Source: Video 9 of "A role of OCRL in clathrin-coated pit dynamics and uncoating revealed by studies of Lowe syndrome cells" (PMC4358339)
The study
The authors use skin fibroblasts from a Lowe syndrome patient, which lack the inositol 5-phosphatase OCRL, an enzyme that dephosphorylates the membrane lipid PI(4,5)P2. They compare them with control cells to test what OCRL does in clathrin-mediated endocytosis and in actin organisation. Earlier work had reported actin comets (actin tails) in such patient cells.

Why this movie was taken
It follows F-actin and a PI(4,5)P2 probe together in one live patient fibroblast. Left panel: F-actin probe mCherry-CH-Utrophin (label 'UTR-Cherry'), grey. Middle: GFP lipid probe, grey. Right: merge, actin red and GFP green. The caption names the GFP probe as GFP-PH-PLCδ, but the frames are labelled 'GFP-COOH-Tubby' (the Tubby C-terminal domain is also a PI(4,5)P2 binder), so the exact probe is unsure. No drug treatment is mentioned. The printed clock runs from 00:00 to 07:48, read as min:s, about 4 s per frame over 118 frames. Scale and focal plane are not stated for this movie.

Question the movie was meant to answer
Where is the PI(4,5)P2 probe relative to F-actin structures, including where these meet the plasma membrane, and how do both change over time?

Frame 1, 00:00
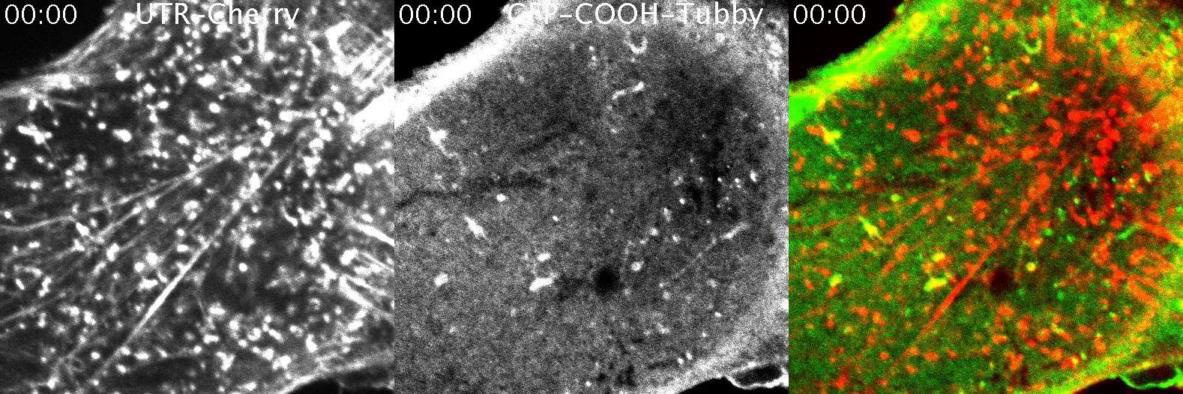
This patient fibroblast lacks OCRL, one of the phosphatases that remove the 5-phosphate from PI(4,5)P2. In cells generally, PI(4,5)P2 is concentrated in the plasma membrane, where it recruits clathrin adaptors and, with Cdc42, activates N-WASP and so Arp2/3-driven actin branching. As a clathrin-coated vesicle buds and uncoats, OCRL and synaptojanin normally help clear the lipid. If it persisted, actin could keep assembling where it should stop, possibly as the comets reported earlier. The movie asks whether the lipid probe sits with such actin and whether the two change together.

F-actin is already arranged in two ways: long stress fibres converge toward one side of the cell, and numerous bright foci, round to short and comma-shaped, crowd the spaces between them. The PI(4,5)P2 probe spreads diffusely, probably as membrane seen face-on plus unbound cytosolic probe, and is strong along the cell margin, where overlapping or folded membrane could also add signal. It also marks a few irregular or curved patches, several coinciding with actin, while most actin foci show no obvious probe enrichment. Those shared patches could be PI(4,5)P2-rich membrane folds, ruffles or internalised compartments. Some foci resemble comets, but one frame cannot show whether they move or where actin is assembling.

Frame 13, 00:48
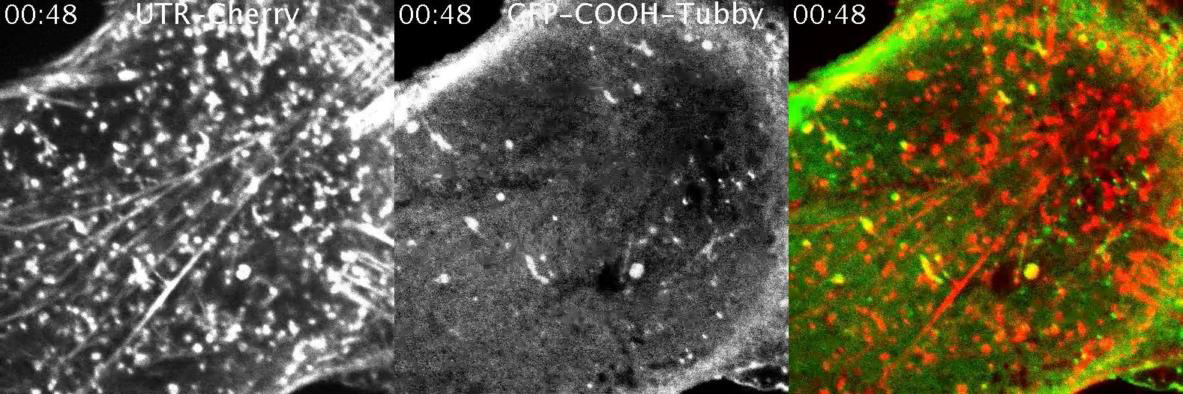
Actin polymerisation is already driving comet-like movement between more durable stress fibres. One focus beside a stress fibre lengthens into a hook within about 16 s, its front reaching the neighbouring fibre while the older part thins and breaks up by 00:48. Toward the upper left, another actin front sweeps through an arc at about 00:16-00:36 and curls, leaving a thinning trail. Neither carries detectable PI(4,5)P2 enrichment as it moves, so a strong lipid accumulation does not accompany every actin burst; no cargo is resolved at either tip.

At two sites the lipid signal follows actin. A round actin focus next to the upper left margin becomes probe-positive from about 00:28, and where the sweeping front nears a second actin body, a probe spot appears within about 8 s, at 00:44. An actin-propelled particle pushing into the plasma membrane and folding it could do this, as could membrane rising into focus.

Elsewhere, a small actin spot that was already probe-positive enlarges into a bright round body, staying almost in place, and a neighbouring shared patch stretches into a curved strand, so these lipid-rich membranes are themselves changing shape.

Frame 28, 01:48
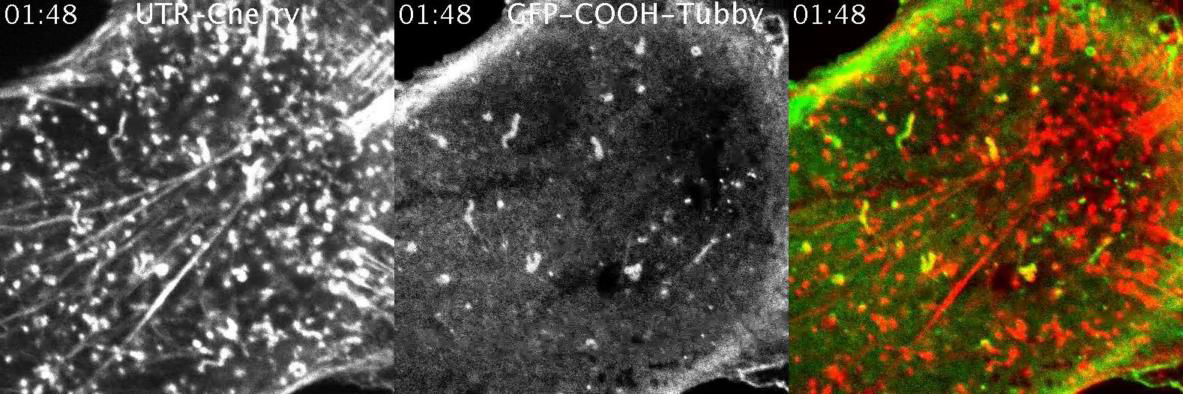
PI(4,5)P2-positive membrane and F-actin now reshape together over tens of seconds. The round body seen at 00:48 stopped growing, became bean-shaped, then two-lobed by about 01:28, and is compact and irregular again at 01:48, carrying both signals throughout. Toward the upper left margin, the small shared spot present at 00:48 lengthens through a hook by about 01:12 into a sinuous strand by 01:36, with F-actin thickest at its advancing end around 01:12-01:28. Actin polymerising on the membrane could push it into such shapes; a fold or protrusion bending within the focal plane would look similar, and no budding is resolved.

Lipid and actin are not strictly coupled. An actin cluster beside a stress fibre lacks clear probe enrichment at 00:48, then gains it within about 12 s, at 01:00-01:08, so visible lipid enrichment follows actin there, unless another structure moved in. On a neighbouring fibre, a large branched actin aggregate appears by 01:48 without matching probe. Conversely, one probe focus near the upper edge opens into a small ring with no matching ring of actin, suggesting a vesicle or a membrane projection seen in cross-section.

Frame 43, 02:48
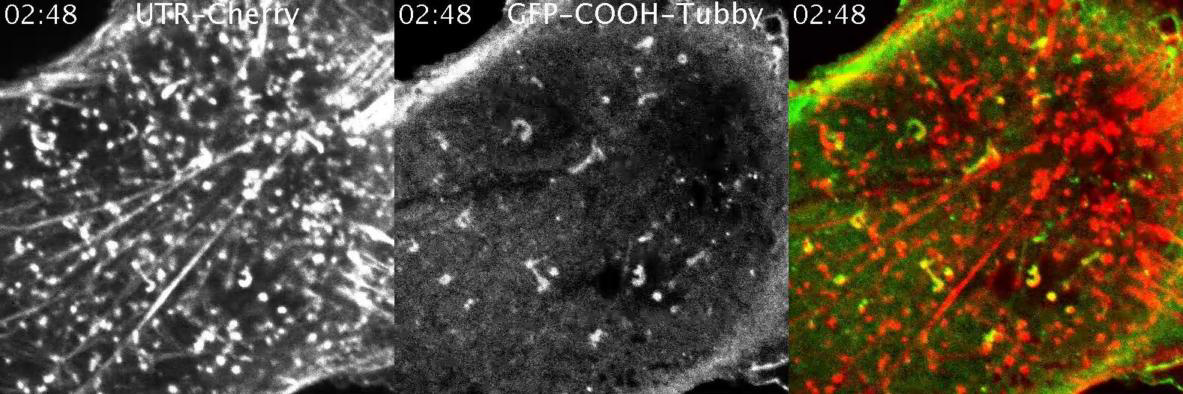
PI(4,5)P2-positive membranes keep bending and unfolding with actin distributed along them, which argues against a simple comet with lipid only at its tip. The cluster beside the stress fibre opens into a triangular loop outlined by both signals from about 02:00. From about 02:16 the loop sends out an extension along the fibre; it closes by 02:40-02:44, leaving a forked strand. Actin pushing on a tubule or membrane fold could do this, perhaps with resistance or guidance from the fibre. Local lipid enrichment is not proven, because folded membrane alone would raise the probe signal.

The sinuous strand toward the upper left curls at its actin-rich leading end while its older end thins, leaving an open arc by 02:48 without visible budding. Two other shared patches also unfold, one into a 3-shaped curve and the other, star-like at 02:16, into a rod by 02:40.

Actin also moves without matching probe. A rod near the fibre convergence advances away from it from about 02:32, and the branched aggregate passes through loops before compacting. At the cell's left side, a compact actin focus travels and draws out into a hook by 02:48. Strong lipid enrichment is therefore not needed for comet-like actin movement.

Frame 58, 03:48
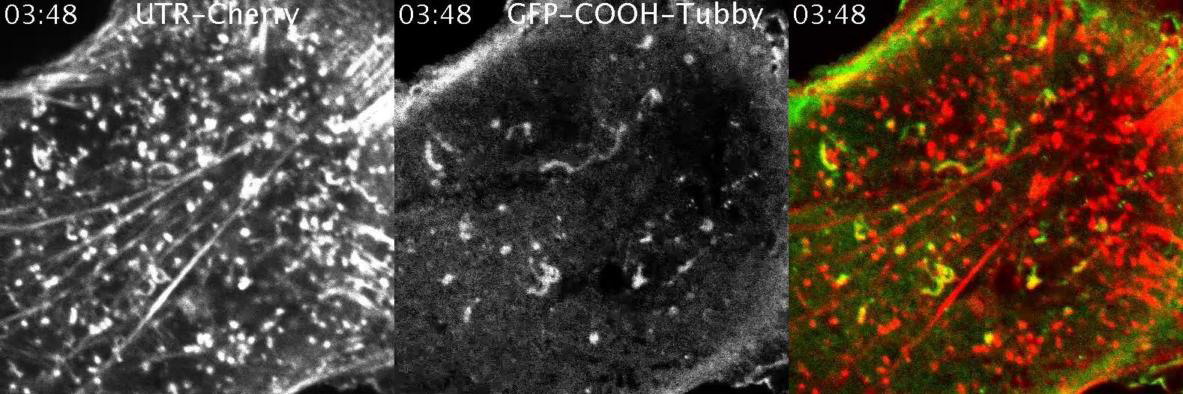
A PI(4,5)P2-positive membrane is being drawn out into a long tubule-like strand, so these shared structures are deformable membranes rather than comets trailing a lipid spot. The forked strand beside the stress fibre lengthens at both ends from the start of this minute and has more than doubled its span by about 03:28, forming a sinuous thread that largely persists at 03:48. F-actin is stronger where it lies near the fibre and thin or faint farther out, so actin may push or anchor part of it; a fold settling into focus remains possible.

Toward the cell's left side, the head of the actin hook keeps advancing and curving with little probe until about 03:08; a probe-positive patch then appears at it and is a curved strand by 03:20. Visible lipid enrichment again follows actin. The rod beside the lower stress fibre bends into a zigzag, while a neighbouring round shared focus swells and opens into a ring by 03:28. The two meet by about 03:36 and form a convoluted knot. The arc toward the upper left breaks into separate spots, which could be fragmentation or parts leaving focus.

Near the fibre convergence, the actin rod's front keeps advancing while its trail thins and fades by about 03:20, without matching probe, as a comet would.

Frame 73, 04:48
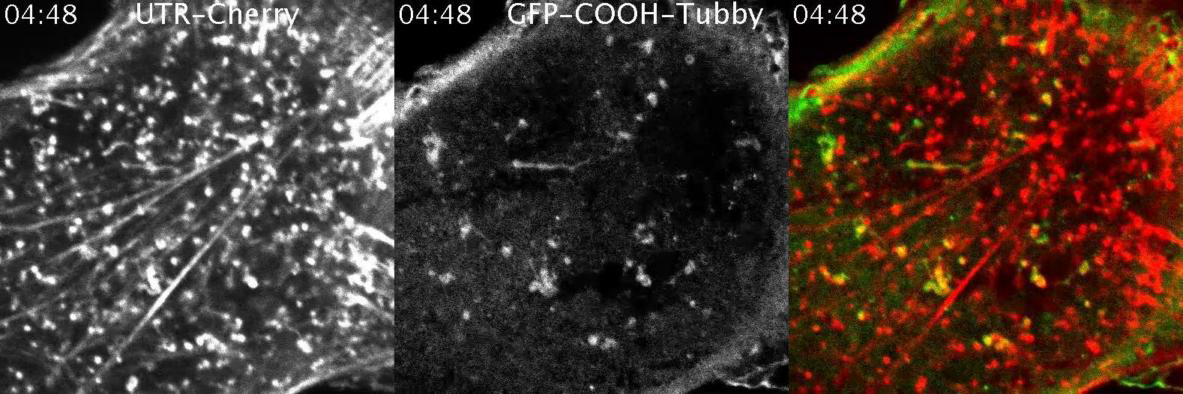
The PI(4,5)P2-positive thread is dividing into unequal parts rather than simply withdrawing. From about 03:56 its middle stretch thins. The end nearer the cell's left side keeps extending and becomes nearly straight, with F-actin along it and a bright actin spot at its leading tip around 04:00-04:20. The opposite end persists as a separate probe-positive knob that turns branched by about 04:28. A faint link is still visible, so scission is not shown. Since the middle alone is nearly lost, bleaching is unlikely; tension may thin or straighten the connecting membrane, or that stretch may leave focus.

Other shared membranes fold back up: the curved strand at the left closes into a loop by about 04:08, then compacts, and the knot opens briefly into a looped shape around 04:00 before contracting. These reversals favour actin-driven membrane deformation.

Actin also turns over without matching probe. The branched aggregate spreads along its stress fibre by 04:00 and breaks into separate spots by about 04:40, while the fibre persists; elsewhere an actin ring forms by about 04:40. Expanding probe-poor zones lower in the cell may mark membrane leaving focus or organelles excluding the probe.

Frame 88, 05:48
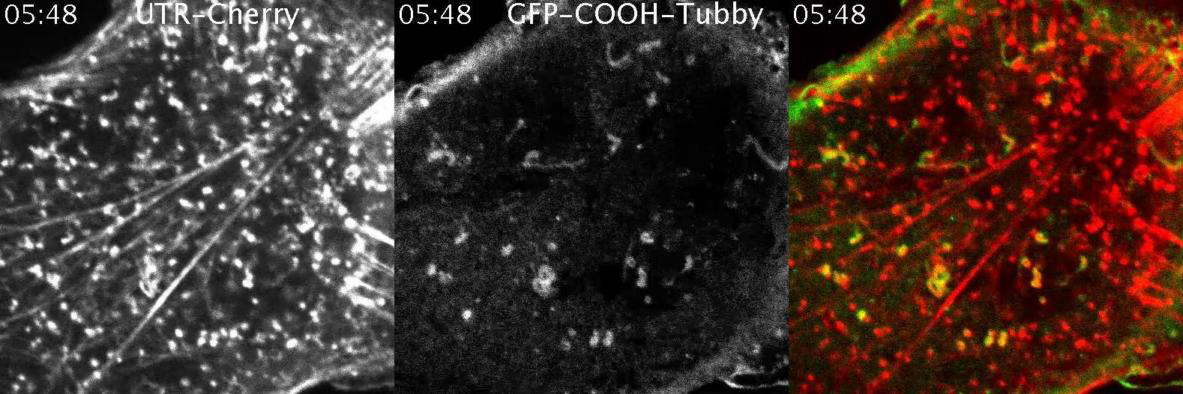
PI(4,5)P2-positive membrane is again being drawn into long strands, now at two new sites, so the earlier thread was not a one-off. Beside the thick actin bundle at the fibre convergence, a short shared streak extends into a probe-positive strand by 05:08, then lengthens and bows outward through 05:48, carrying little F-actin by then. Near the upper edge, another strand lengthens around 05:08 and curves into a hook by 05:28. Here F-actin is faint along the older, straight part but strong at the advancing curve by about 05:36, as expected if polymerisation at one end bends or extends the membrane. A pre-existing fold coming into focus remains possible.

The older straight strand thins and its left end curls up, while the large patch beside the lower stress fibre opens into a ring by 05:48, suggesting a loop or a fold seen in cross-section.

Actin also assembles a sinuous thread without matching probe near the convergence: it is prominent by 05:04-05:08 and largely broken up by 05:20. Such rapid turnover contrasts with the slower, longer-lived PI(4,5)P2-positive strands.

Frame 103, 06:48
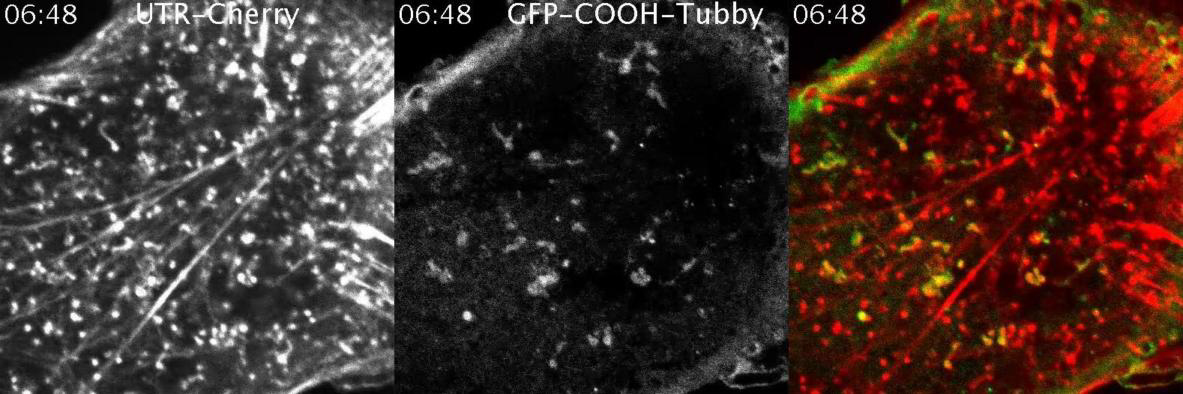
PI(4,5)P2-positive membranes are again retracting in some places while extending in others, so each seems to be controlled locally rather than by a cell-wide change. The bowed strand beside the thick actin bundle thins from about 06:00 and its inner stretch is gone by 06:40, by withdrawal or by leaving focus; a short outer piece remains at 06:48. Meanwhile, in the upper left of the cell, an existing actin focus gains probe signal by about 06:00, then both signals lengthen together into a curved strand by 06:16-06:24. It reaches a fainter probe-positive streak that was already there, so the two make a V-shaped figure by 06:40-06:48, with F-actin now brightest at the meeting point. Lipid enrichment again follows actin, and polymerisation probably extends the membrane.

Other shared membranes refold in place. The hook near the upper edge uncurls and joins a neighbouring patch as a long S-shaped strand, the elongated body in the probe-poor zone turns ring-like, then three-lobed, and the large ringed patch compacts. None visibly pinches off.

Actin also forms a rod near the upper edge from about 06:16, and low in the cell a thick actin head sweeps through an arc from about 06:24, leaving a thinning trail like a comet. Neither has clear matching probe, while the main stress fibres persist.

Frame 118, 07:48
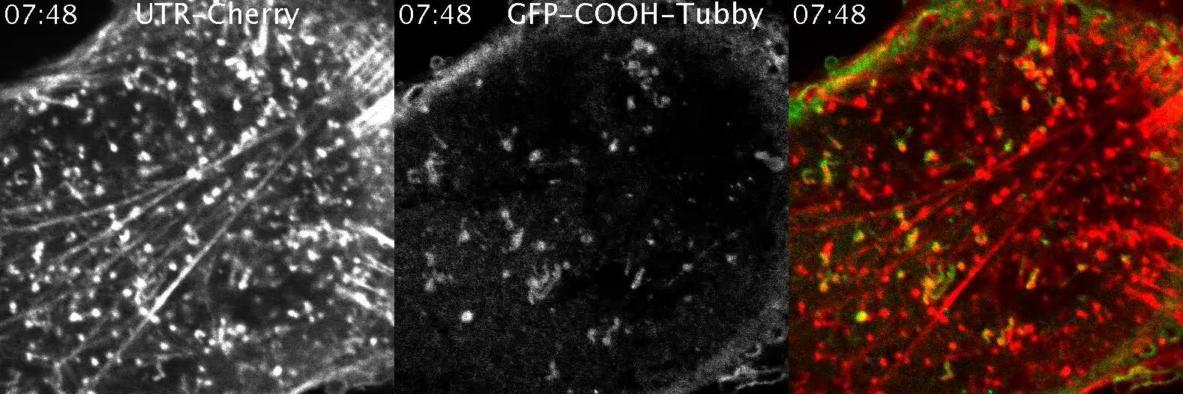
The cell ends as it began, with PI(4,5)P2-positive membranes folding and unfolding largely in place, so the remodelling looks sustained rather than a single episode. In the upper left, the V-shaped figure shrinks gradually: its F-actin trail fades while a bright actin and probe spot persists at the meeting point, still with short thin arms at 07:48. Polymerisation has probably waned there. Beside the thick actin bundle, the outer remnant of the bowed strand becomes a compact, bright probe-positive rod by about 07:00 and persists. The three-lobed body loses one lobe by about 07:36 and narrows into a short rod. Beside the lower stress fibre, the large shared patch broadens, then resolves into several curved, nearly parallel strands, favouring a folded membrane over a single vesicle. The S-shaped strand near the upper edge lasts until about 07:40, then breaks into spots, by fragmentation or refolding. One round shared focus barely changes, so carrying both signals does not ensure deformation.

Actin also builds an aggregate on the upper stress fibre by 07:28-07:36, which spreads along it by 07:48 without clear matching probe.

Overall, actin probably shapes many PI(4,5)P2-positive membranes, but also assembles without detectable enrichment. Without control cells, this movie cannot attribute either behaviour to OCRL loss.

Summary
This OCRL-deficient fibroblast keeps a durable set of F-actin stress fibres while small actin structures between them assemble and disperse within tens of seconds. Most actin foci show no detectable PI(4,5)P2 enrichment, and a minority advance like comets, leaving thinning trails (00:16-00:36, 02:32-03:20, 06:24-06:48). PI(4,5)P2-positive membranes, probably tubules, folds or protrusions, deform among them, often with F-actin along their length or strongest at an advancing end. By 01:48 shared spots have become lobed or sinuous. One strand beside a stress fibre lengthens into a long thread by about 03:28, then thins in the middle from 03:56 while both ends persist. More strands extend by 05:48, and some shrink or refold by 07:48, when the large patch resolves into curved strands.

Actin polymerisation probably bends and extends these membranes, with stress fibres perhaps guiding or anchoring some. Actin also assembles rods, rings and aggregates without matching probe throughout. Pre-existing membrane moving through focus could account for some apparent growth and retraction.

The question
The movie answers partly. The PI(4,5)P2 probe is diffuse across the cell and strong at the margin. From 01:48 on, about 10-19% of actin foci carry detectable probe enrichment, against 3-6% expected by chance, while about 70-85% of clear probe foci sit on actin. On these it usually runs along the structure rather than capping a comet, and the comet-like actin structures followed here had no clear probe at their tips. That does not exclude lipid on small vesicles: other work links SNX9-driven comets in OCRL-deficient cells to combined PI(4,5)P2 and PI(3)P signals (PMC5674896), and such a vesicle could lie below detection. Stress fibres show no enrichment. Shared structures change shape over tens of seconds, sometimes together, but the two signals can also separate, and some probe-positive spots and rings lack matching actin.

Both signals are present at the margin, but the images do not resolve whether internal strands connect to the plasma membrane. Effects of OCRL loss cannot be judged without control cells. This cell keeps stress fibres, although the study's Video 5 caption describes their loss in patient cells, so that phenotype must vary.

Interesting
1. Visible probe enrichment followed actin at five sites (about 00:28, 00:44, 01:00-01:08, 03:08-03:12 and 05:52-06:00), at two of them where a comet-like actin front arrived or stopped. Comets may run into the plasma membrane and fold or push it, as actin-propelled bacteria do when they form protrusions (PMC3728924), rather than only respond to the lipid. Confidence is moderate for the order, low for the mechanism, since membrane could have entered focus. Fast volumetric imaging with a neutral membrane marker, plus acute Arp2/3 inhibition, would test this.

2. Long probe-positive strands extend and then thin, withdraw or fade (02:48-04:48, 05:08-06:40). They may be plasma-membrane invaginations, protrusions or folds under local actin force. Confidence is moderate for deformation, low for identity. An extracellular dye, washed or quenched, and correlative electron microscopy would test continuity with the surface.

3. Diffuse probe dims smoothly to roughly a quarter or a third of its starting level at the margin and in the bright interior, while discrete structures stay visible. It is weakest near the actin-rich fibre convergence from the start, and such dim regions fade almost to the display's black level. Bleaching is the simplest reading, though PI(4,5)P2 could also be falling or redistributing. Confidence is high for the dimming, low for a lipid change. A binding-dead GFP probe, a second PI(4,5)P2 sensor and reduced illumination would discriminate.

